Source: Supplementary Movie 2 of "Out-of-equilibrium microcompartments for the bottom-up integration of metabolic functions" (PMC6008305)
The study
The authors build cell-free artificial compartments from water-in-oil droplets and put simple NAD-dependent enzyme reactions inside. Glucose-6-phosphate dehydrogenase (G6PDH) uses glucose-6-phosphate (G6P) to turn NAD+ into NADH; inverted membrane vesicles (IMVs, about 167 nm) extracted from E. coli oxidise NADH to NAD+.

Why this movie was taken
It follows one emulsion of 300 pL droplets made of four mixed populations given four different G6P concentrations, lying still in a 2D observation chamber. There are no living cells. Blue is NADH fluorescence (365 nm excitation); NAD+ is not seen. The matching figure probably gives the contents: NADH 1 mM, about 1200 IMVs per droplet, G6PDH 1 U/mL, and G6P 0.5, 1, 1.5 or 2 mM, with a red dye (sulforhodamine B, 0 to 20 µM) marking the population. The red channel is not apparent in the frames checked. Single panel, 19 frames; no clock or scale bar is visible. The figure covers 23 h of incubation; the movie's frame interval is not stated. Movies 1 and 2 share the same description.

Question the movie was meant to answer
How does NADH fluorescence in individual droplets change over time, and does it differ between droplets?

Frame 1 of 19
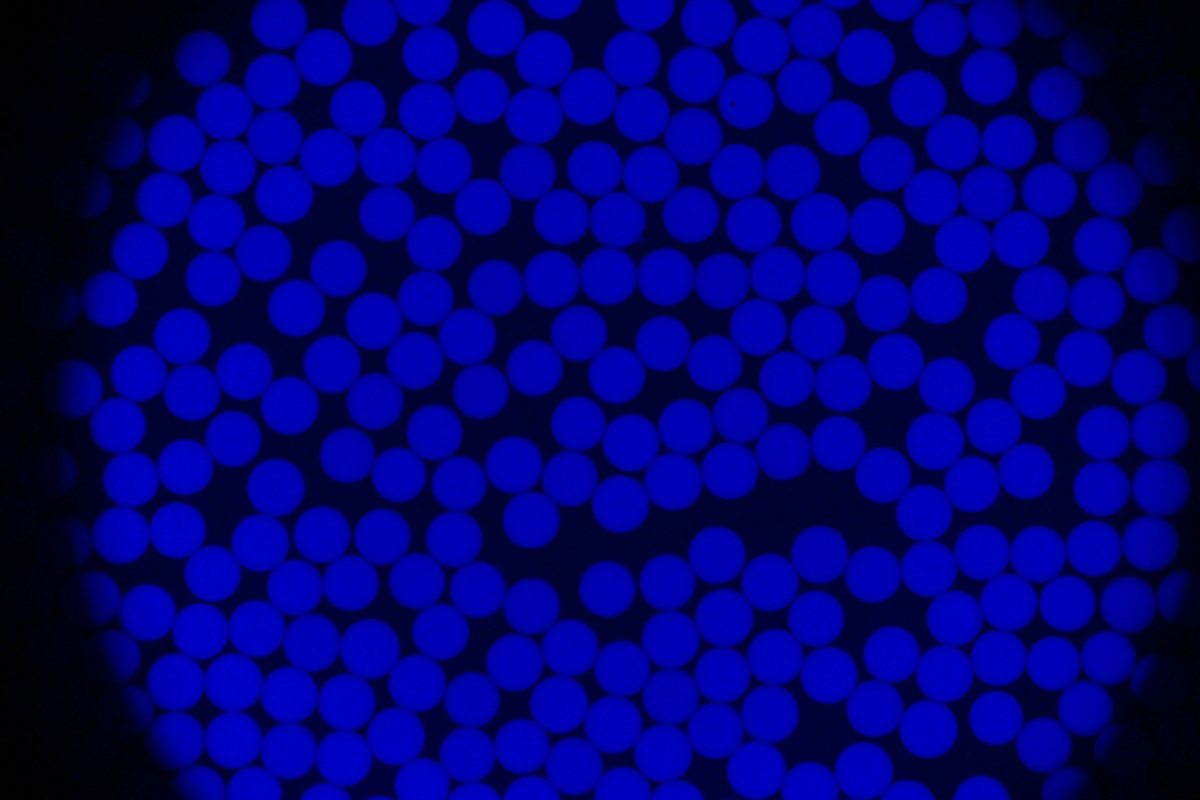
The droplets all start rich in NADH, and the four G6P populations cannot yet be told apart: across the well-lit area, NADH fluorescence is similar from droplet to droplet and even within each one, while the oil between them stays dark. The dimming at the rim follows the illumination, so it does not indicate oxidised cofactor.

Each 300 pL droplet is a closed, cell-free reactor. The IMVs are pieces of E. coli inner membrane turned inside out, so their respiratory NADH dehydrogenases face the droplet's solution. These pass electrons from NADH through quinones and oxidases to oxygen, leaving non-fluorescent NAD+. G6PDH reverses that step, spending one G6P for each NADH it restores. G6P is therefore the fuel, and the cofactor cycles between the two reactions.

If G6PDH outpaces the IMVs, NADH should stay high while G6P lasts, even as fuel is being burned, and then fall as the vesicles oxidise the remaining pool. This bright state could thus mean active cycling or simply the NADH loaded at the start; one frame cannot separate them. The experiment asks whether fuel content sets when each droplet goes dark, probably the 0.5 mM droplets first and the 2 mM droplets last, and whether neighbours keep independent timing.

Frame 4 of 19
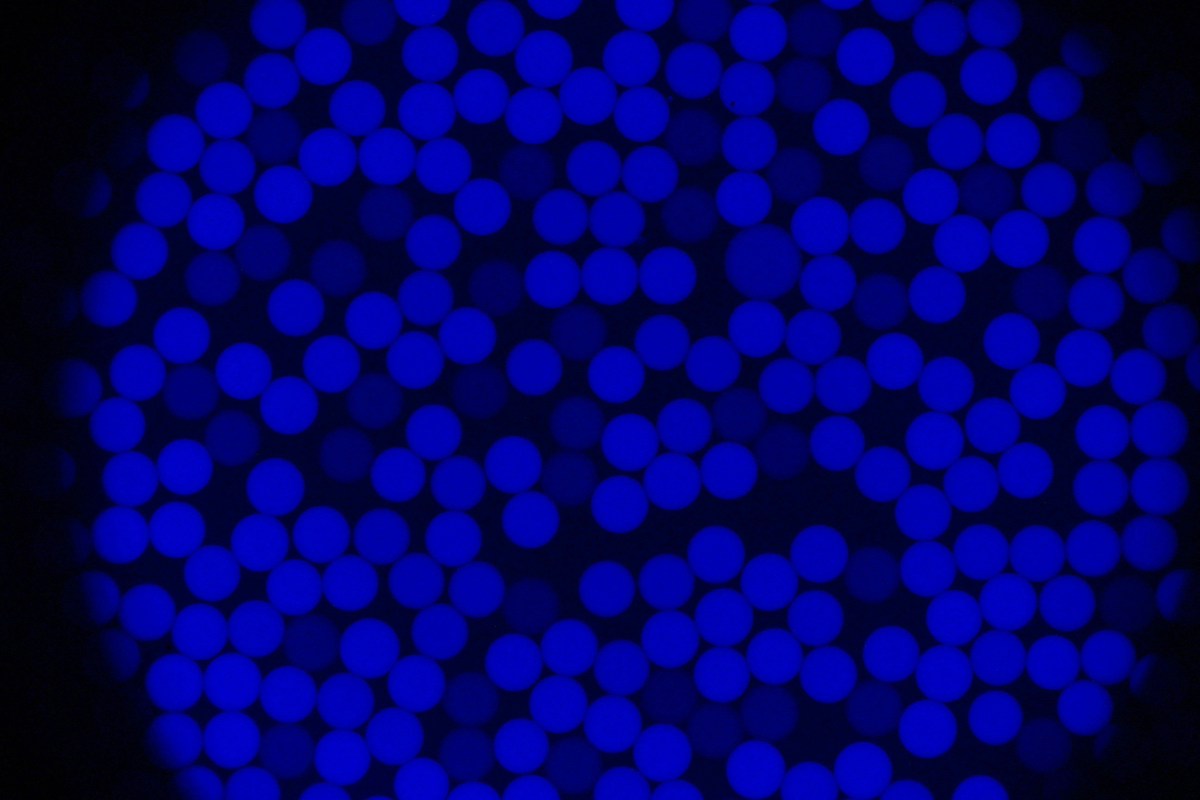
One population has run short of effective fuel and its IMVs are now draining the NADH pool. About a fifth of the droplets, scattered among bright neighbours, lose a little NADH at first, then about a quarter, and now hold slightly under half of their starting signal. They are probably the 0.5 mM G6P set: once G6PDH can no longer keep pace, oxidation runs unopposed. They were already about 3% dimmer than their neighbours in the first frame, so the IMVs may have been gaining ground from the start. Their near-synchrony fits about 1200 IMVs per droplet, enough to average out loading differences.

If the bright droplets carry the same vesicles, they must be regenerating NADH, so their steady signal now looks like active cycling rather than the initial load alone. Dim and bright droplets keep their contrast while touching, so NADH and fuel are not equalising noticeably through the oil.

One pair did lose its separation: a partly depleted droplet and a bright one fused into a larger droplet holding about 70% of the starting NADH signal. Mixing alone would give about this level, so no burst of regeneration is needed to explain it.

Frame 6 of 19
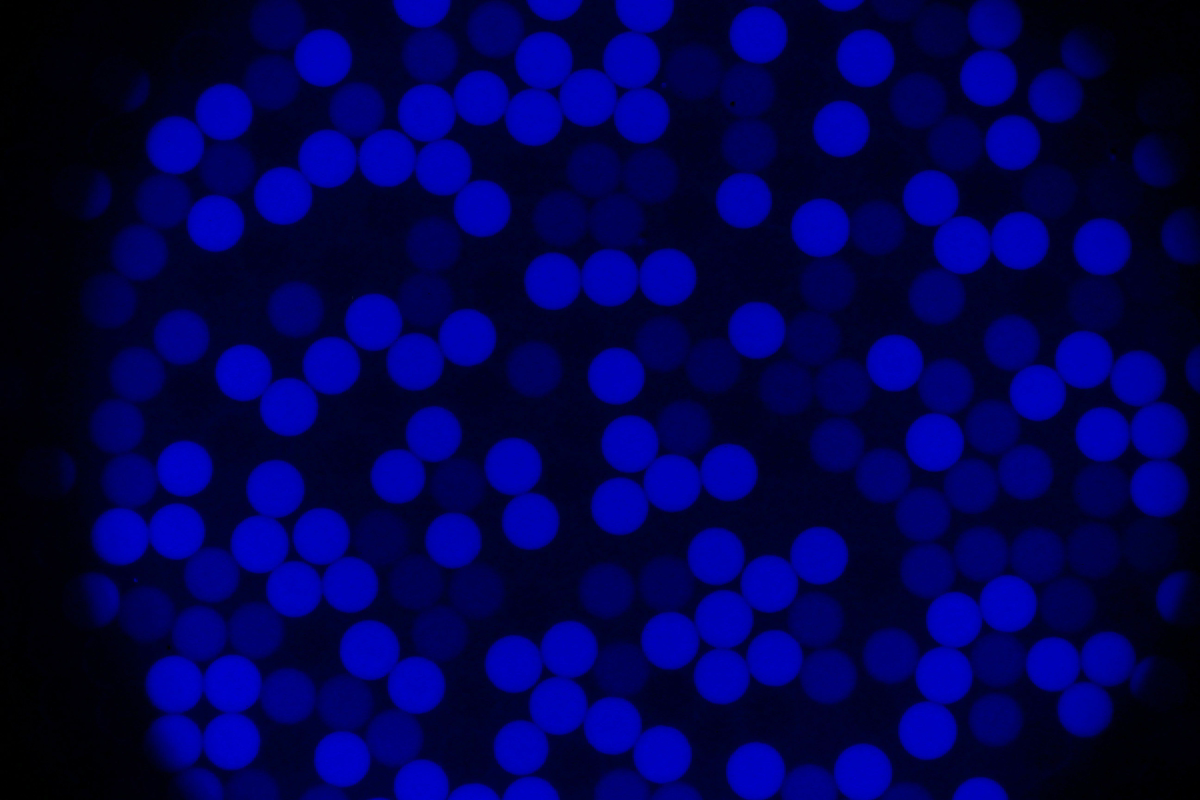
A second population has now run out of effective fuel, and its IMVs are oxidising the NADH that G6PDH had been maintaining. These droplets, about a third of the total and probably the 1 mM G6P set, fall together to about 80% and then to about 40% of their starting signal. Meanwhile the first population loses its remaining NADH and fades into the oil. Slightly under half of the droplets stay bright, as expected if the two better-fuelled sets are still cycling.

A flat plateau followed by a rapid fall suggests that fuel sets when the collapse starts, while IMV activity sets how fast the pool drains. The second set's remaining NADH ranges from about 30 to 60% between droplets, probably from small differences in enzyme, vesicle or fuel loading.

The fused droplet drained later than the first population but ahead of this second wave. That is the timing expected if merging averaged the fuel of a 0.5 mM and a 1 mM droplet, so its bright partner was probably a member of this second set and gained the depleted one only a brief delay.

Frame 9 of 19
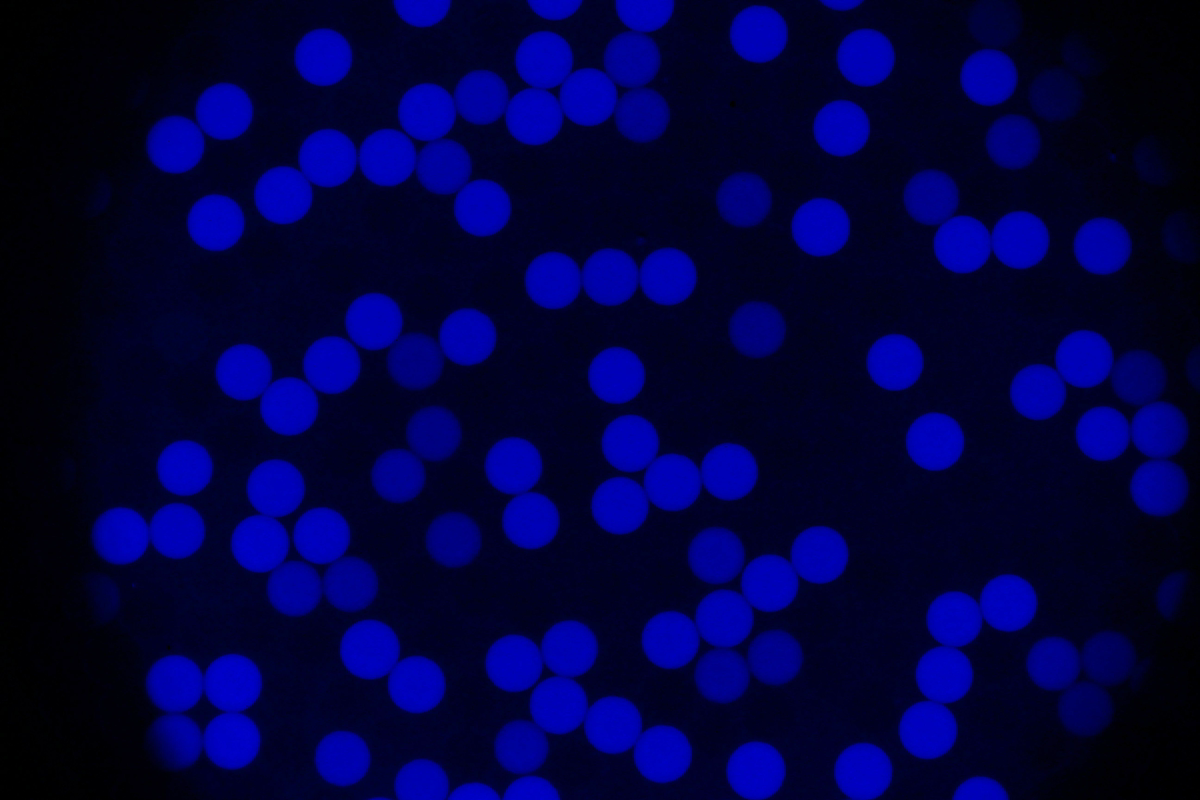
The third population, probably the 1.5 mM G6P set, is reaching its own fuel limit, and its IMVs are now oxidising NADH faster than G6PDH can restore it. Roughly a quarter of the droplets that were still bright slip slightly at first, then clearly, to about three-quarters of their starting signal, while touching neighbours, probably the 2 mM set, hold their plateau. Meanwhile the second population oxidises its last NADH and fades into the oil.

This third decline looks more gradual than the second, which lost about 60% of its NADH within two frames of leaving its plateau, against about a quarter here. If the frames are evenly spaced, the oxidising side is probably weaker by now, perhaps because the IMVs have aged or oxygen is scarcer; accumulated NAD+ could also slow their dehydrogenases. So my earlier split, with fuel setting the onset and IMVs the drain rate, still works, but the IMV rate may not be constant over the incubation.

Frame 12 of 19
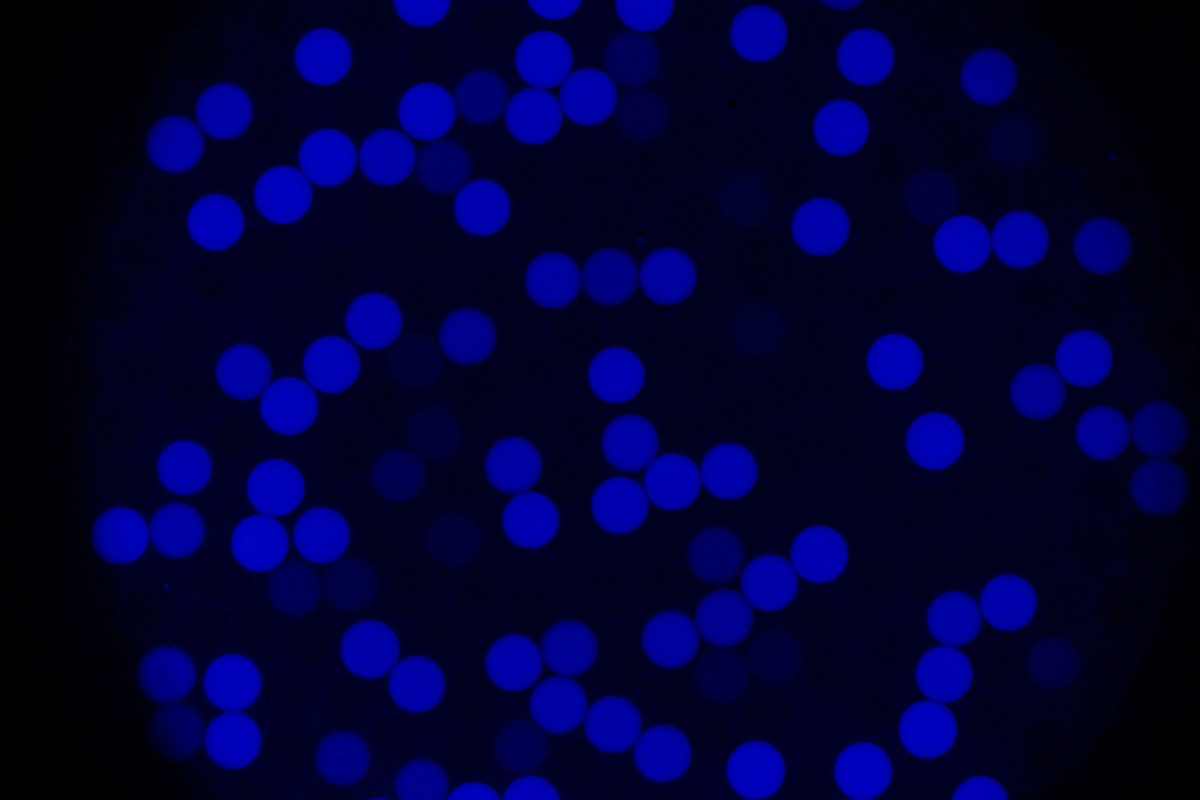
The IMVs are draining most of the NADH from the droplets that were already slipping, and further droplets now join the decline, but no longer in step. Most of the earlier group now hold less than a quarter of their starting signal, and a few laggards remain clearer. Meanwhile the once-uniform bright droplets spread into a graded range: some still hold near plateau, many slip slightly and others are clearly reduced.

I had taken these neighbours as probably the 2 mM set, but that now looks too simple: the new decliners may be late 1.5 mM droplets, early 2 mM ones, or both, and no dye signal separates them.

Small differences in G6P, enzyme or vesicle loading probably accumulate over a longer run and widen the timing. In a touching row of three, the middle droplet is down to about 77% of its start while both partners are still near 97%, supporting independent reactors. The declining droplets keep losing NADH in every step, so oxidation is slower than in the first two waves, if frames are evenly spaced, but has not stopped.

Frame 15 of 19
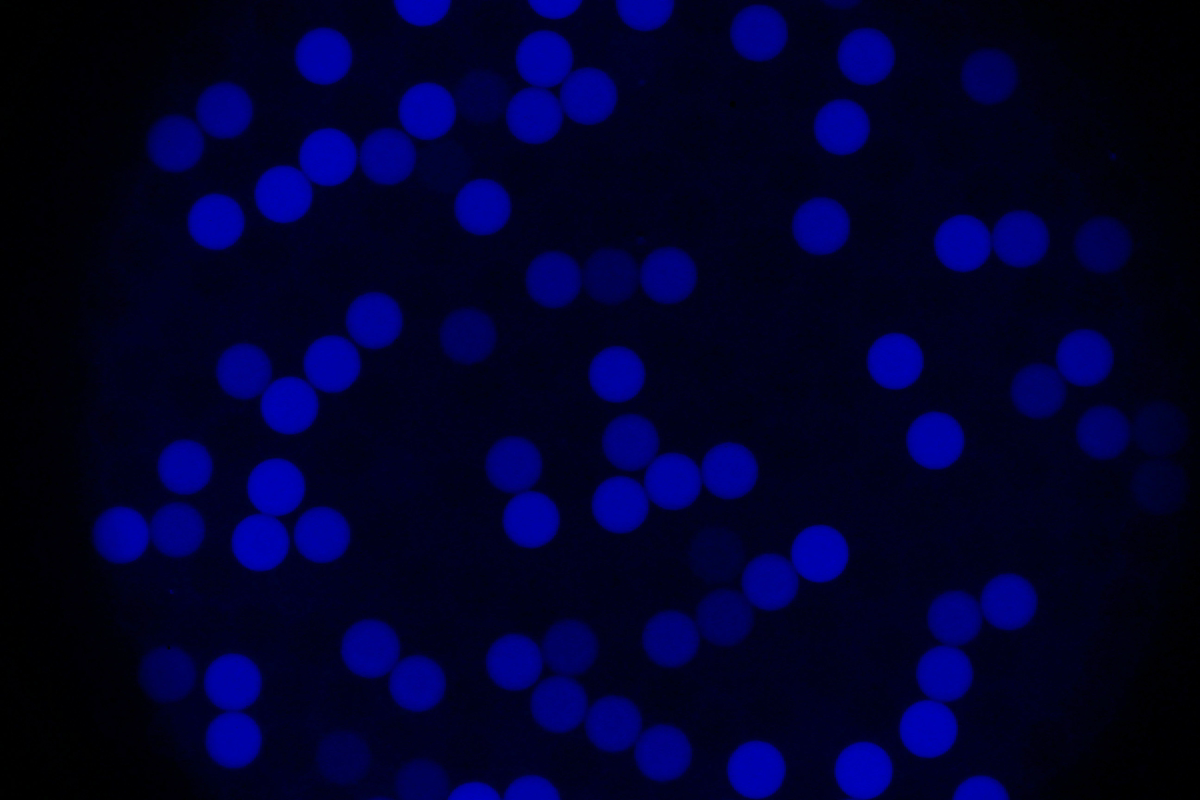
The IMVs are now winning in most of the remaining droplets. The third population's last visible members fade into the oil, the half-drained droplets become faint, and several near-plateau droplets begin to slip. The brightness ranking largely holds, so droplets appear to follow similar declines at staggered times: in the touching row of three, the middle reactor is down to about 40% of its starting signal while both partners, near 97% before, have dimmed to a little over 70%.

About 1200 IMVs per droplet would give only about 3% random loading variation, which seems too little for this spread unless frame intervals are very uneven. Unequal vesicle activity, clumping, enzyme ageing or a 1.5/2 mM mixture probably adds to it.

Bright and faint droplets occur both centrally and near the rim, and sometimes touch, arguing against a simple chamber-wide oxygen gradient. The brightest droplets probably still have enough G6P for G6PDH to match the IMVs.

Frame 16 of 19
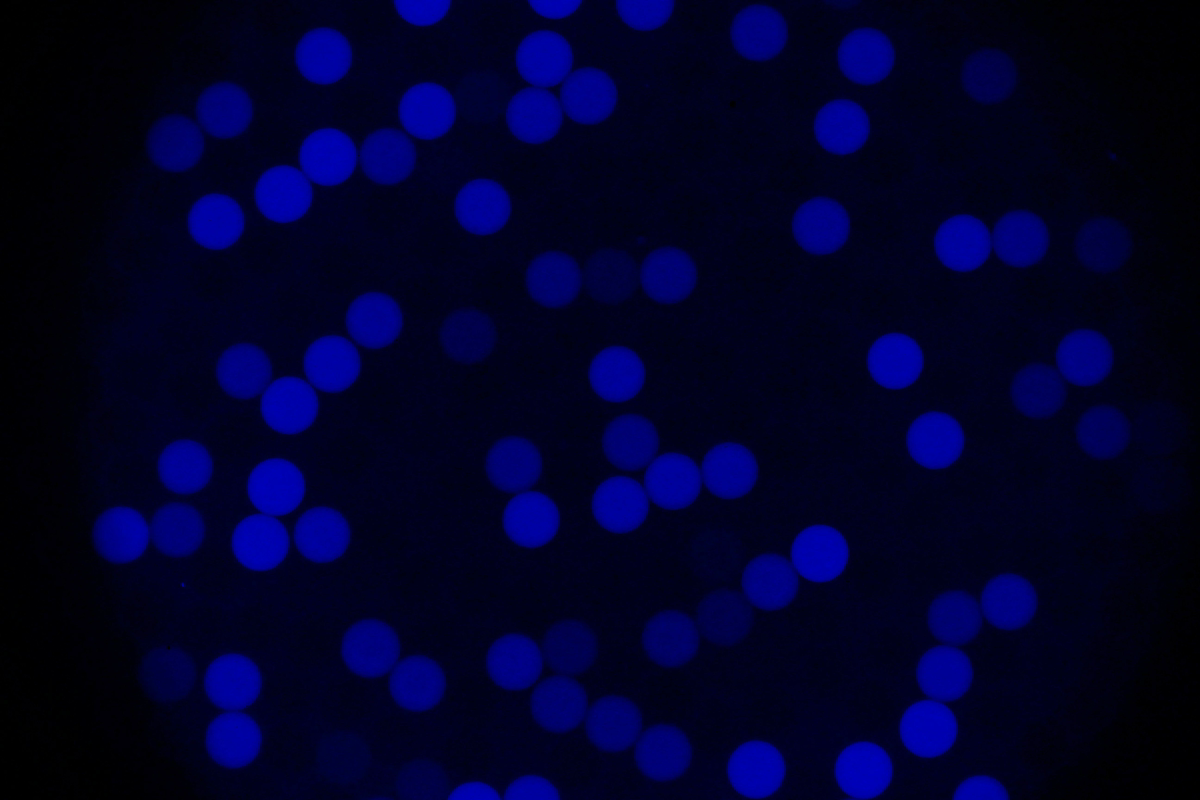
The IMVs keep draining NADH from the reactors that had already lost balance, while G6PDH still holds the best-fuelled droplets almost at plateau. The faintest droplets fade nearly into the oil, the half-drained ones lose a further modest step, and the brightest barely change. This selectivity argues against photobleaching or a lamp drift as the main cause, since either should also dim the bright droplets in proportion.

Dim droplets lose a larger fraction of their signal than those just leaving plateau. That is expected if remaining G6P still supports some regeneration in the brighter ones. It would also fit a roughly constant oxidation rate, because the bacterial NADH dehydrogenases probably stay close to saturated until NADH runs low; in absolute terms faint and half-drained droplets lose similar amounts.

No droplets fuse or visibly recover, and touching neighbours keep their different levels. The middle reactor of the row of three is now down to about a quarter of its starting NADH while its partners, near two-thirds, dim more slowly, so each compartment continues on its own schedule.

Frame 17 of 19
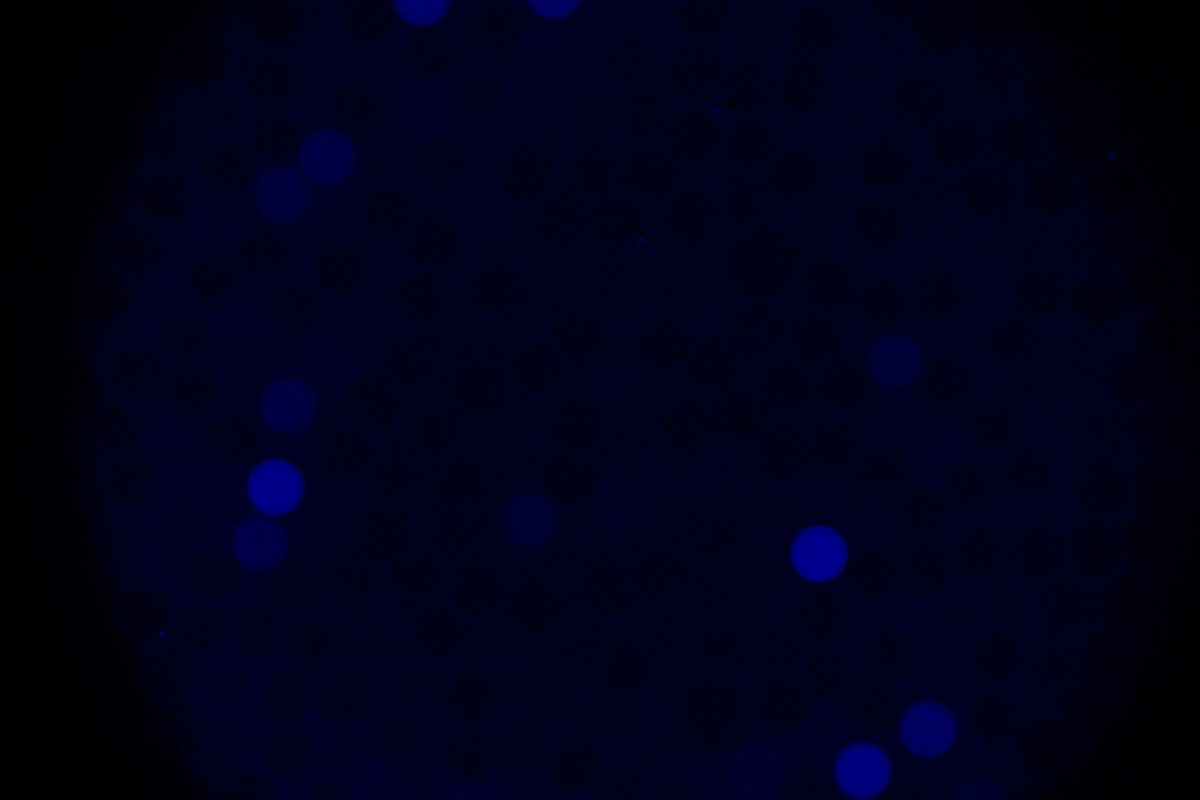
Nearly all the remaining reactors have now exhausted their effective fuel, and their IMVs have oxidised most of the NADH. Even droplets near plateau a frame ago have faded to faint or background level, including the whole row of three. About a dozen stay visible, mostly drawn from the brightest before, so the ranking broadly persists. Only a few still hold half of their NADH or more, probably 2 mM droplets with slightly more G6P or weaker vesicles. One keeps about three-quarters of its starting signal while its formerly similar touching partner keeps about a quarter.

Lamp dimming cannot explain this, because these survivors lose far less and the oil does not darken. Older spent droplets stand out more clearly as slightly darker discs against the oil, so most compartments remain intact. One touching pair of long-spent droplets has merged into a single larger disc; with both already empty of NADH, the fusion leaves no metabolic trace.

Such a collapse after so small a previous step suggests a longer time gap, though a steeper fall after fuel exhaustion may contribute. Uneven spacing would undercut my frame 9 inference that oxidation had slowed.

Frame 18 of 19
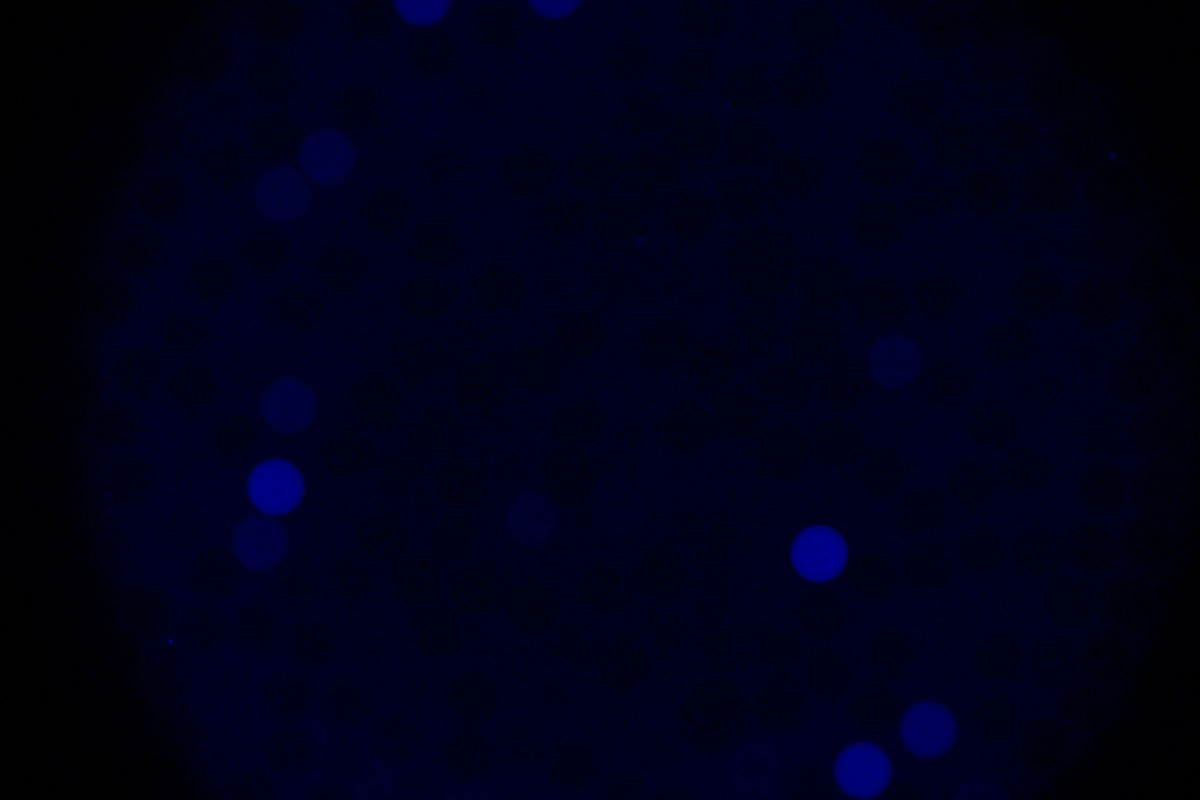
The IMVs take a further small share of NADH from the reactors that are already failing, while the three or so brightest droplets hold nearly steady, probably because G6PDH still has some G6P there. The faint droplets each lose a similar small amount, about 5% of the starting signal. No reactor newly collapses, recovers or fuses. The small step after the previous plunge again points to uneven frame spacing rather than oxidation switching on and off.

In the upper touching pair, both faint droplets dim by the same small amount and keep the difference between them, so there is no sign of NADH passing from one to the other. Elsewhere, a bright droplet keeps its sharp contrast with the dim one it touches, so each compartment still appears to run on its own content.

The longest survivors are few, so they are probably the slow tail of the 2 mM set rather than the whole population.

